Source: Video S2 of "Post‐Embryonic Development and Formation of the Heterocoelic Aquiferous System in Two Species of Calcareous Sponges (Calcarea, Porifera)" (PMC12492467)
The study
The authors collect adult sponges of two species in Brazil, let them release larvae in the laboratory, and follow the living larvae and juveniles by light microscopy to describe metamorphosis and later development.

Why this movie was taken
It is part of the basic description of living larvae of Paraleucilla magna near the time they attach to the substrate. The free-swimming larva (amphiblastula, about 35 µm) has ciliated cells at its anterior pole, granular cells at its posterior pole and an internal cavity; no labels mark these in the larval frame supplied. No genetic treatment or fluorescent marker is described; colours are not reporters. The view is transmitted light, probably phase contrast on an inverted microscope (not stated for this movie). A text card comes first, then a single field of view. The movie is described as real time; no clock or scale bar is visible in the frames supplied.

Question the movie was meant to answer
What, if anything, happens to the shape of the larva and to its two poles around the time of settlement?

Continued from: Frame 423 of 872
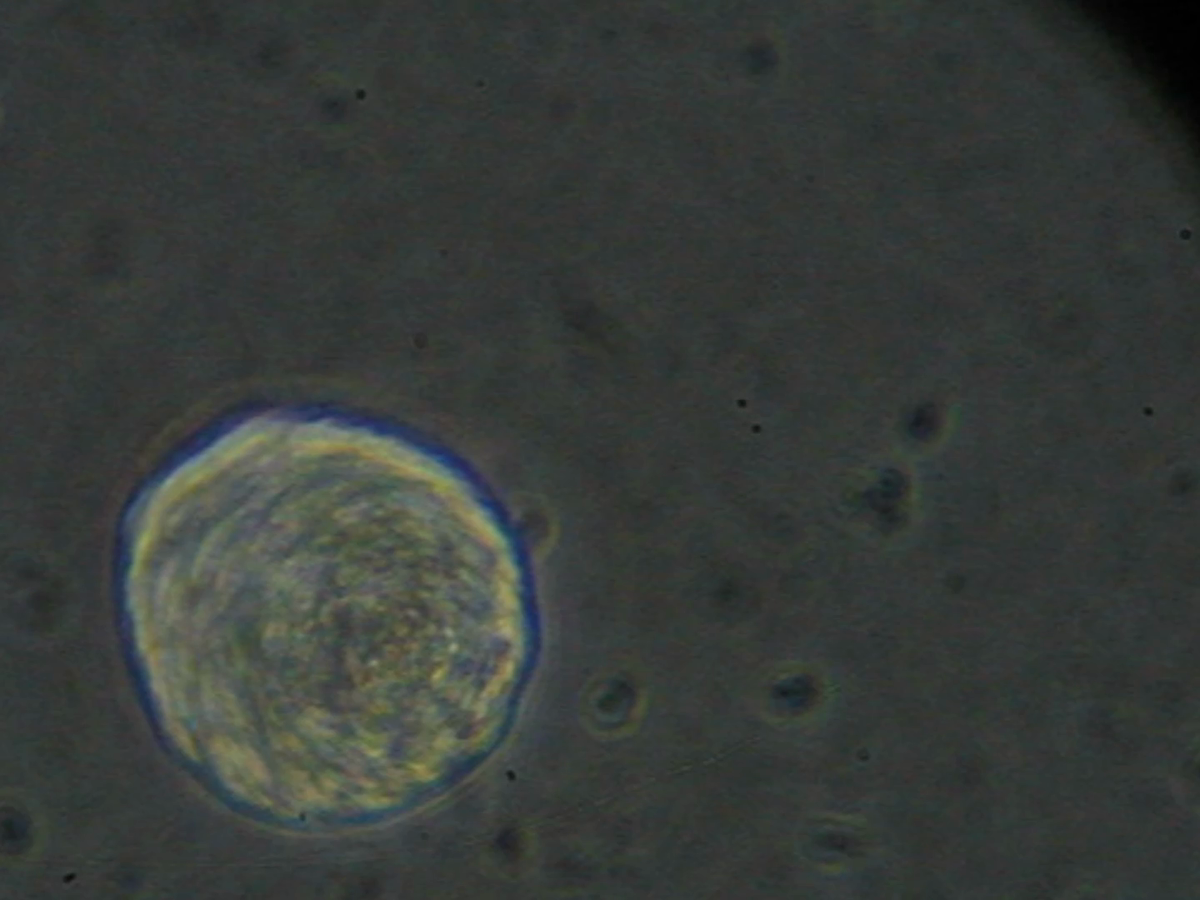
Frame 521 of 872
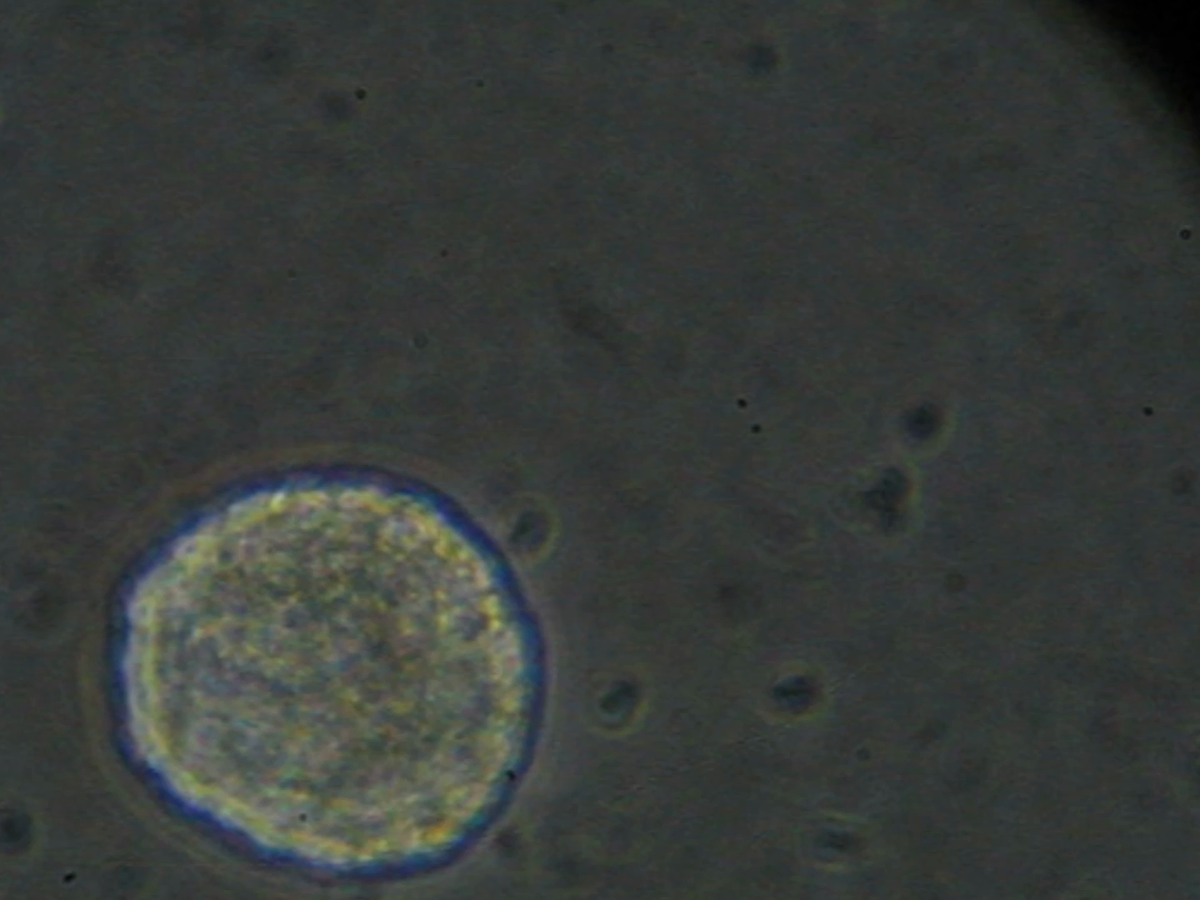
The larva has tipped so that its granular posterior pole faces the viewer, as the authors' label now states. This explains the nearly round, gently lobed outline and the missing notch: the folded ciliated pole probably points away from us, so the roundness is a change of view rather than unfolding. Granules fill the disc, as expected for the posterior cells, although single cells and their borders are not resolved. With that pole end-on, neither infolding depth nor granular-cell spreading can be judged.

The larva turns about another 35 degrees before the label holds the footage. Turning seen down this axis may be spin around the swimming axis, as in many ciliated larvae.

The hold under the label is an edit, so that stillness is not settlement. When the footage resumes, the larva has turned only about 10 degrees more and shifted less than a tenth of its diameter, and its granules are fairly sharp. The spin has slowed, perhaps because it is tipping or because beating has weakened, but the body still moves past the debris, so firm attachment remains unsupported.

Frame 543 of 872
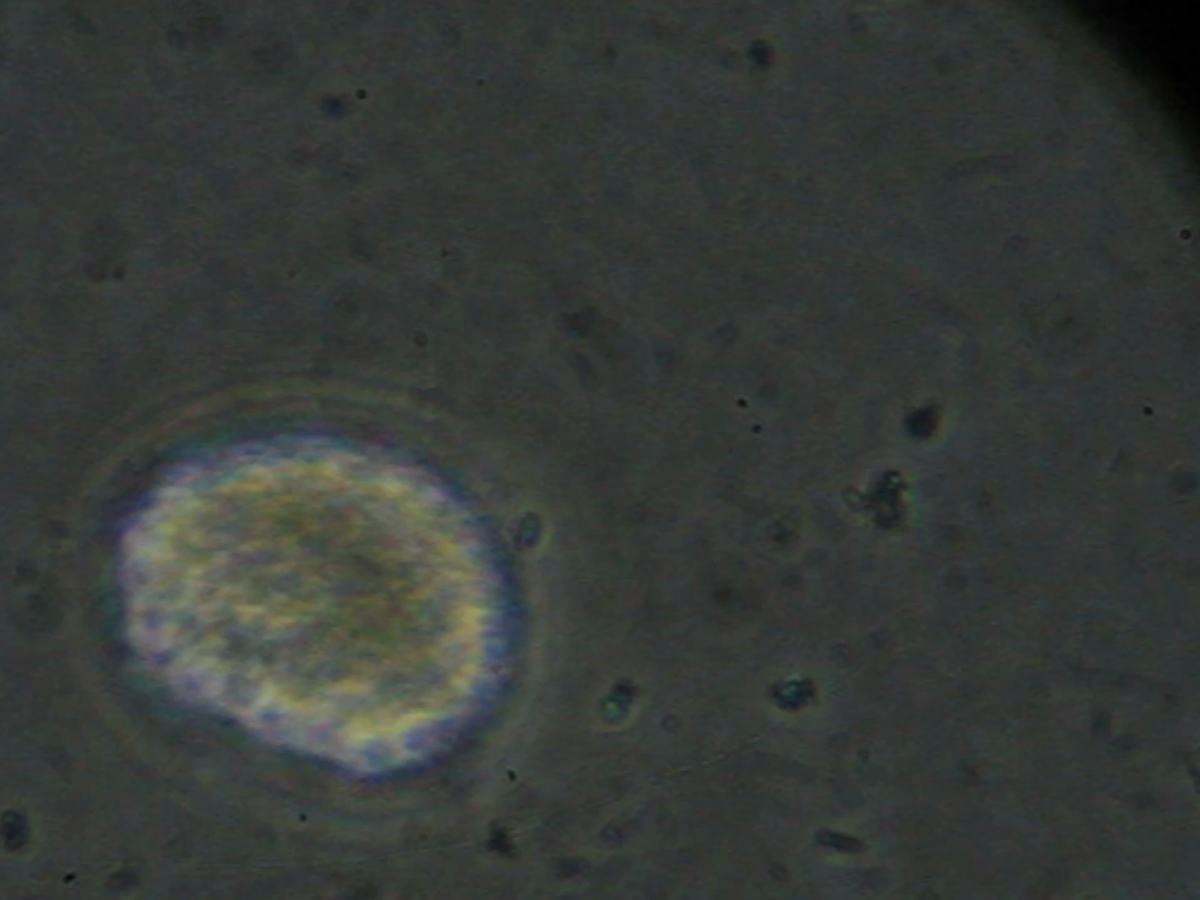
The larva tips again, bringing its folded face back into profile. The near-round, posterior-end view becomes a shorter oval with one side flattened, and by the end that side dips very slightly inward. This is probably the ciliated pole, still folded. Its return within a brief stretch of real-time video supports the earlier reading that the round outline was a change of view, not unfolding. Some of the shrinkage and edge blur comes from focus moving to the debris, so the dip cannot be scored as new infolding.

The spin in the viewing plane has almost stopped, but the larva has not: the body shifts by roughly a sixth of its diameter past the debris and its granules smear. Late streaks lie nearly parallel across the body instead of ringing a centre, and run roughly along the flat face. That would fit cilia rolling the larva around its pole-to-pole axis, now lying sideways, though drift could contribute. It is still not firmly attached. The opposite, presumably granular side stays convex, with no visible spreading over the ciliated face.

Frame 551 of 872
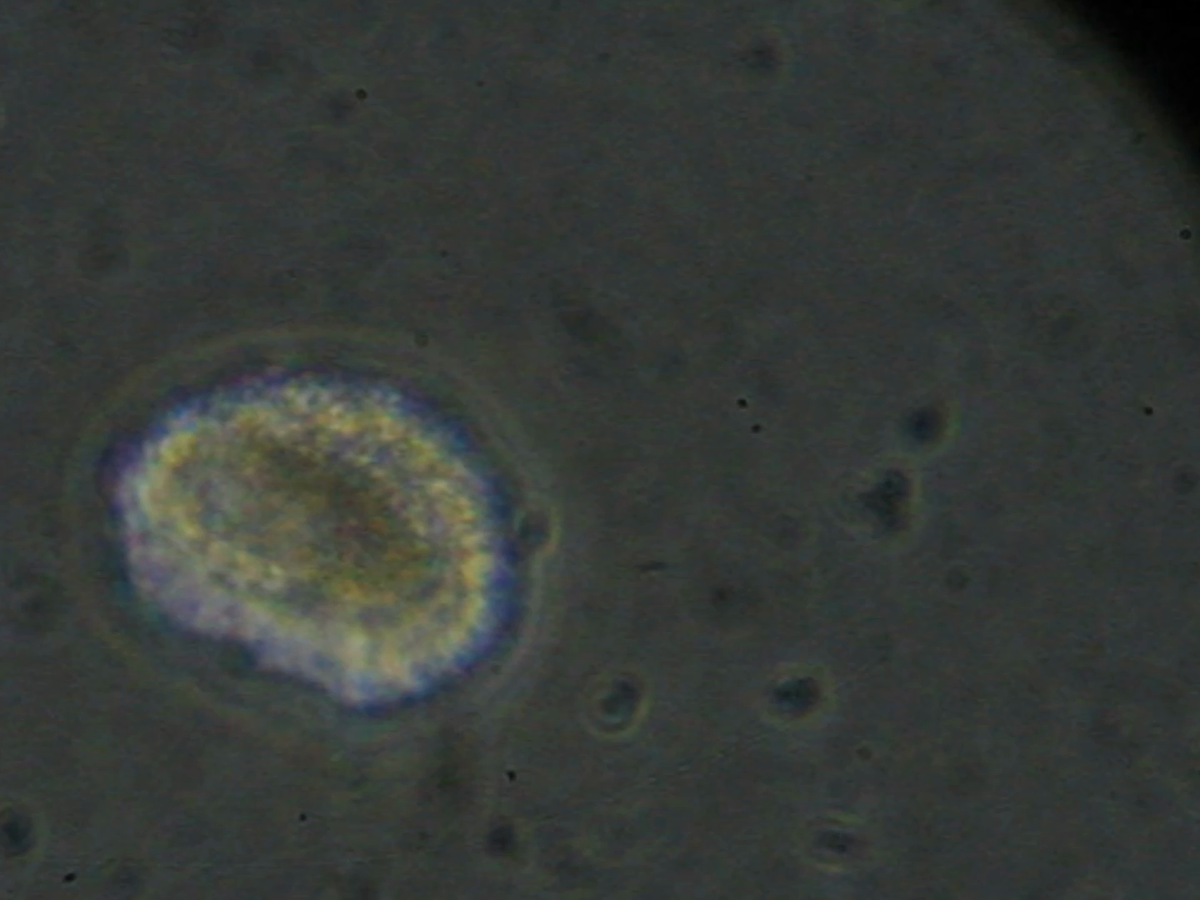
The larva's ciliated pole still presents a flattened, shallowly dipped face. As focus rises from the debris into the body, the broad dip persists, so blur alone did not create it, but the change of focus means it cannot be counted as deeper infolding. A small notch also appears in that edge in the last frame, where the face crosses a debris particle, so it is probably overlap rather than a detail of the fold.

The section also separates the body better. A paler, less granular border lines the indented face, a granule-rich rim follows the convex side, and a dark oval runs parallel to the face, displaced toward the posterior. This fits bent ciliated cells pressing toward a flattened cavity, although a blurred or tilted lip or overlapping cells could look similar.

The larva slides about an eighth of its length past the debris, roughly away from the folded face, with little swing of its axis. The granules lose their streaks, so any rolling has probably slowed. Residual ciliary beat or a current could drive this drift; firm attachment remains unsupported. The granular pole stays convex, with no visible spreading.

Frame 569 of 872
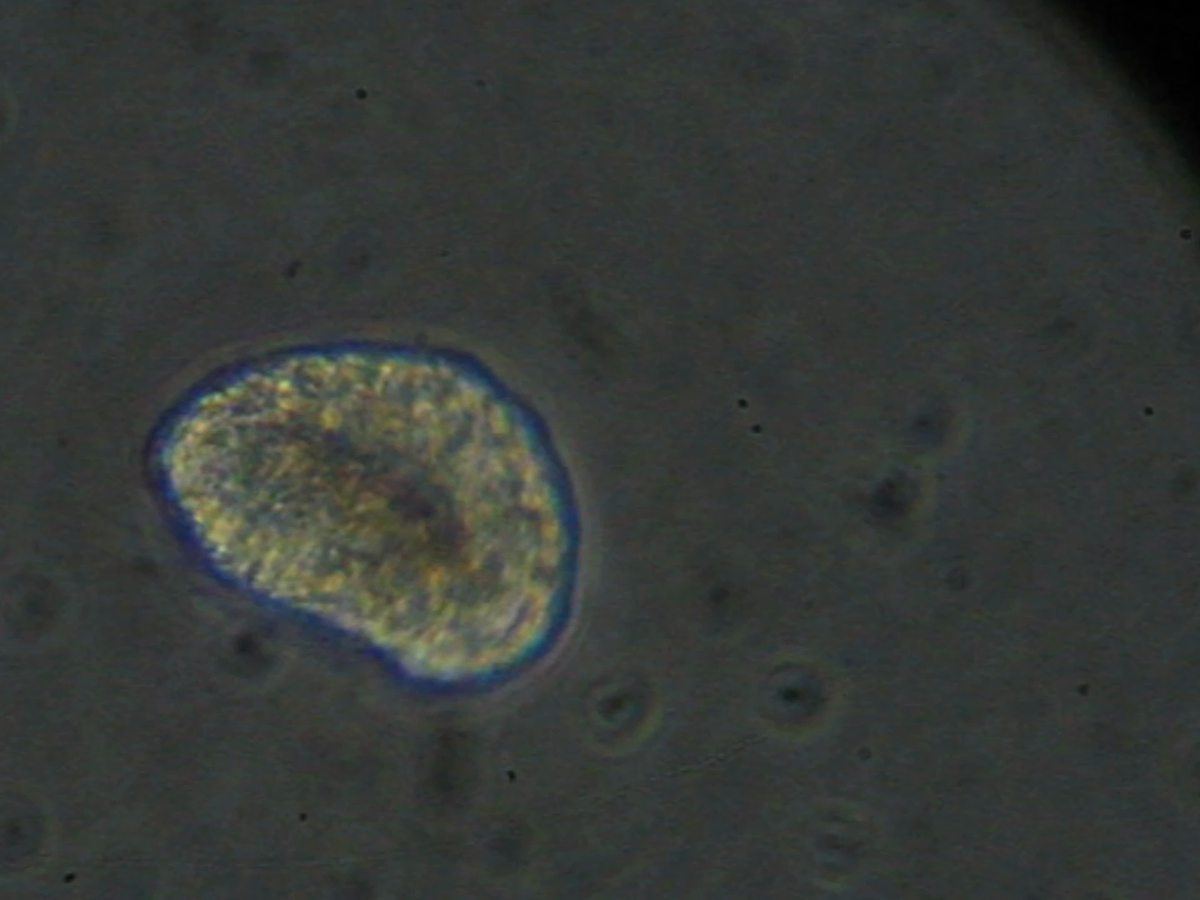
The larva remains folded at its ciliated pole and is still mobile. With mid-body now in better focus, the indented face reads as one broad, shallow concavity ending beside a blunt lobe, while the opposite end tapers. This uneven cup may reflect asymmetric infolding or a tilted view; the focus change prevents scoring it as deeper.

A debris particle stays put beside the face as the larva slides clear of it, and the concavity remains without it, so the bend belongs to the larva. The pale border along the face disappears, with granules now reaching that face, so it was probably a blurred or tilted lip rather than a distinct ciliated layer. The dark inner band persists and still parallels the face, favouring a flattened cavity, though overlapping cells remain possible.

The larva shifts back and forth, then moves roughly an eighth of its length over another particle. Granules briefly streak along the face, then sharpen, consistent with intermittent ciliary propulsion and against firm attachment. The posterior side stays convex, without visible spreading.

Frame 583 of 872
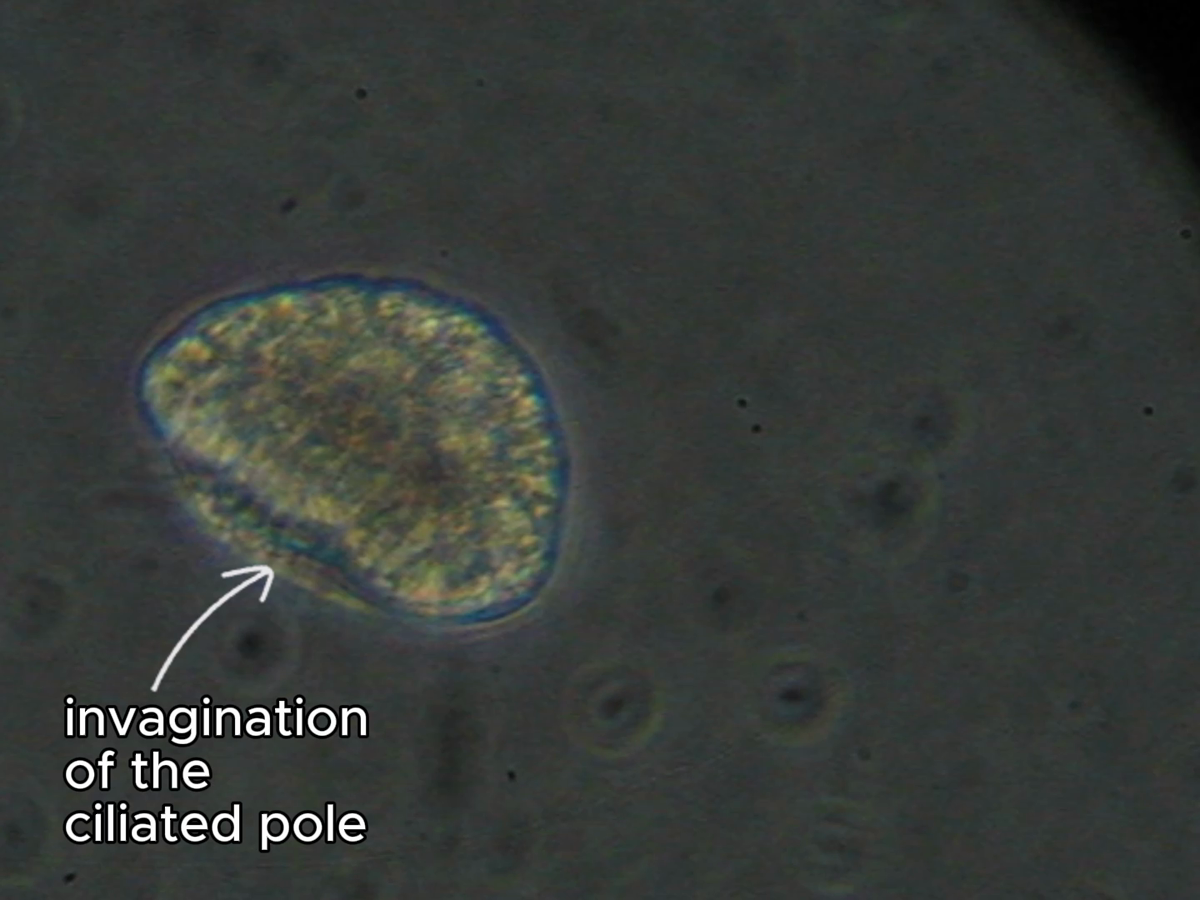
The larva tips so that we look obliquely into the fold at its ciliated pole, which the authors label as the invagination. A thin crescent carrying granules emerges along the indented face, separated from the main body by a dark trough. This is probably the cup's far or near rim with the hollow behind it, so the ciliated sheet appears sunk within a raised margin rather than merely nicked in profile. The lopsided cup I described last time therefore owes more to tilt than to asymmetric infolding.

The crescent appears within a few frames of real-time video, too fast for new invagination to be the likely cause, so depth still cannot be scored. The inner band fades as the larva tips, as a flattened cavity seen less edge-on might, though focus also changes.

The larva moves about an eighth of its length past the debris, mostly away from the folded face. It is not firmly attached, and the posterior side remains convex.

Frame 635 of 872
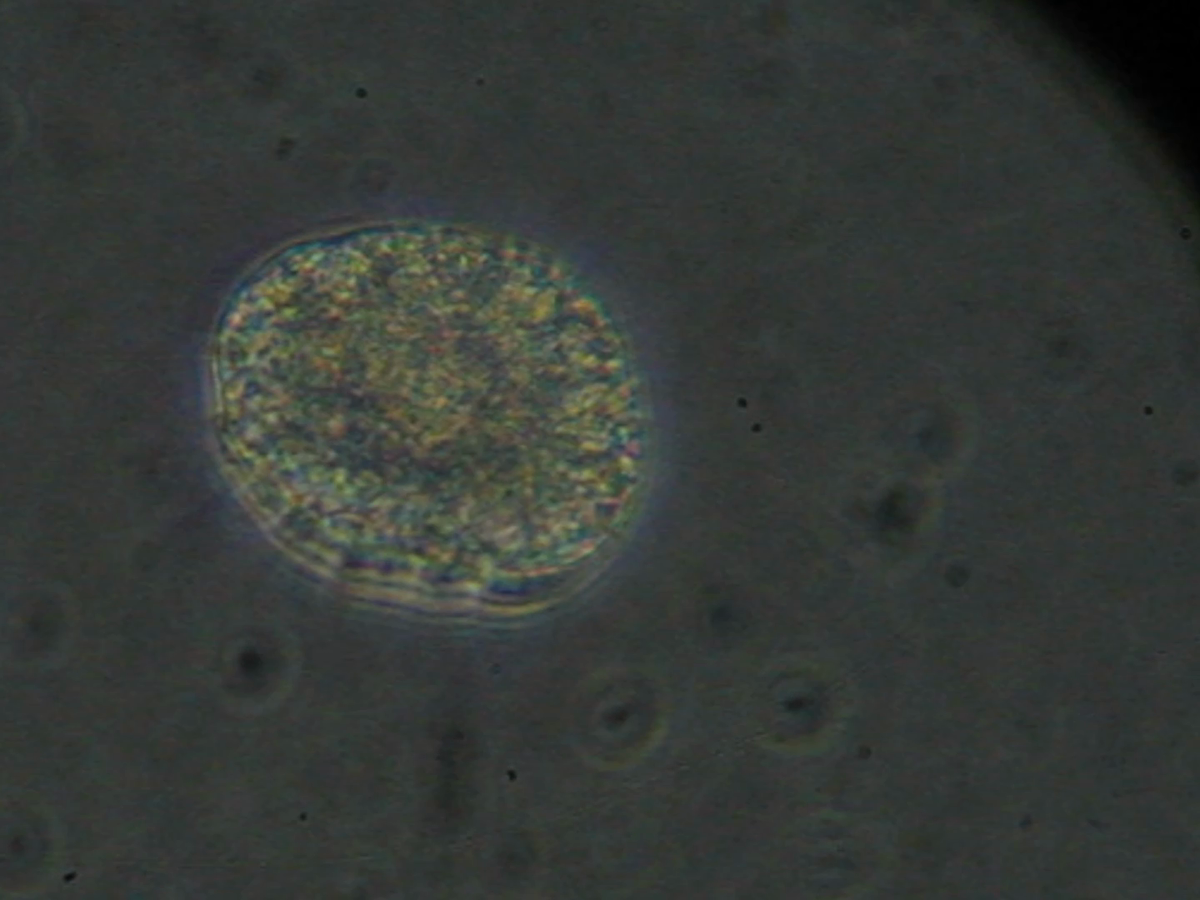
The larva tips further, turning the fold at its ciliated pole nearly face-on. The thin crescent widens into a broad granular margin, and the dark trough slides inward and fades to a diffuse arc below the body's centre. This is what a shallow cup should show as it rotates: the hidden rim comes into view and the hollow becomes a shaded depression. It strengthens the reading of a sunken ciliated sheet within a raised margin. The rounder outline is therefore probably a change of view, though some opening of the cup cannot be excluded.

The tip is quick and carries the body roughly a seventh of its length past the debris. The larva then nearly stops, its position holding while granules on one flank still streak for a moment. Ciliary beat has probably weakened or become balanced; this could be early contact, but earlier pauses were brief. Transmitted light cannot tell whether the fold faces the substrate, as anterior attachment would require. No granular-cell spreading is visible.

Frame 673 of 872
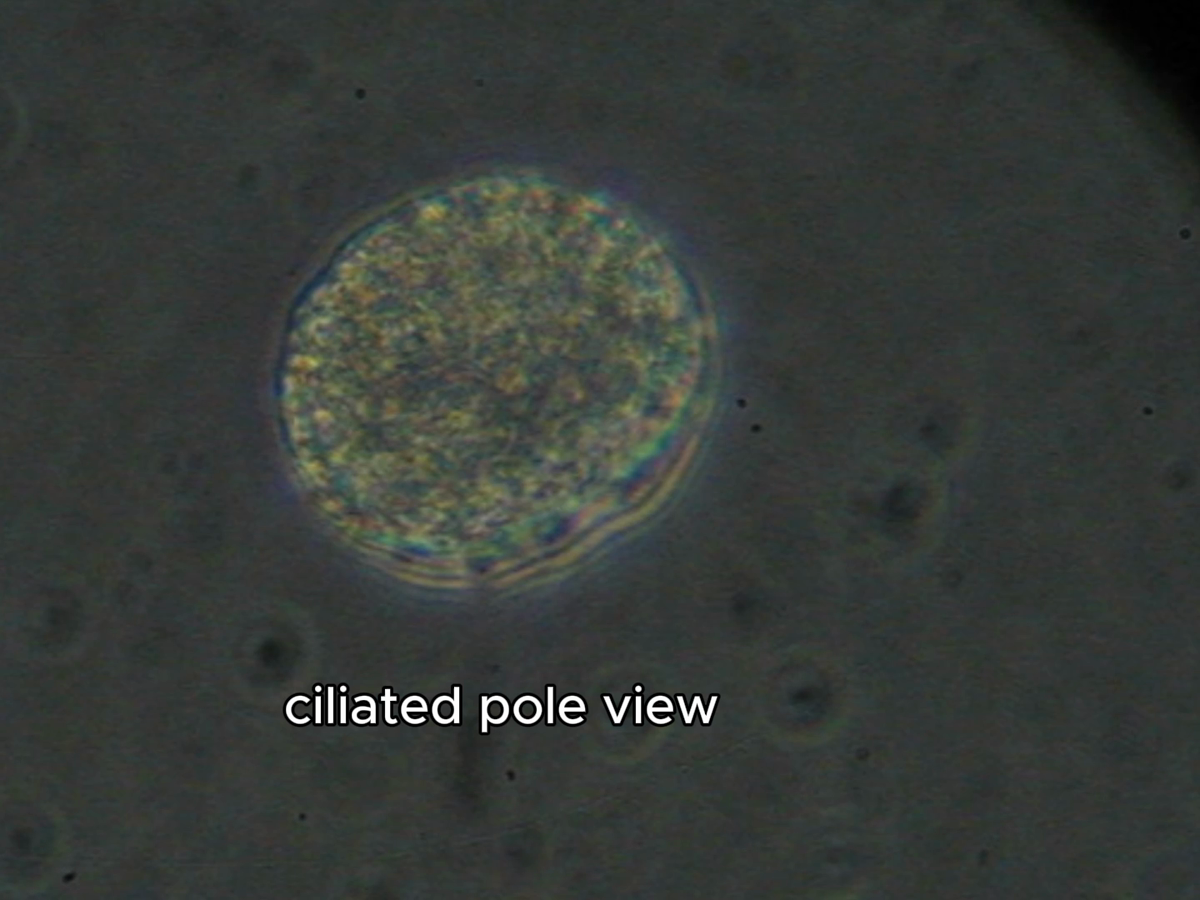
The larva finishes tipping so that its ciliated pole faces along the viewing axis, as the authors' label now states, supporting the earlier nearly face-on reading. The dark arc spreads into a vague central shadow with no sharp rim or opening. A broad, shallow cup seen end-on would look like this, but face-on its depth cannot be judged. A pale, scalloped border turns with the body along one flank; these bulges may be larger posterior cells showing beyond the ciliated field, although defocus fringes blur their shape.

The earlier pause was not attachment: the larva pivots about 30 degrees, its granules smear briefly, and it moves about a sixth of its diameter before being held for the label. Blurred particles drift the same way, the nearest by about 4% of the larva's diameter and those farther off by little more than 1%. Stage movement would carry them equally, so most of the nearest particle's drift probably reflects flow around the moving larva, as beating cilia could drive. The sharp specks never move and may be dust in the optics, so they are a poor reference for the substrate. No granular-cell spreading is visible.

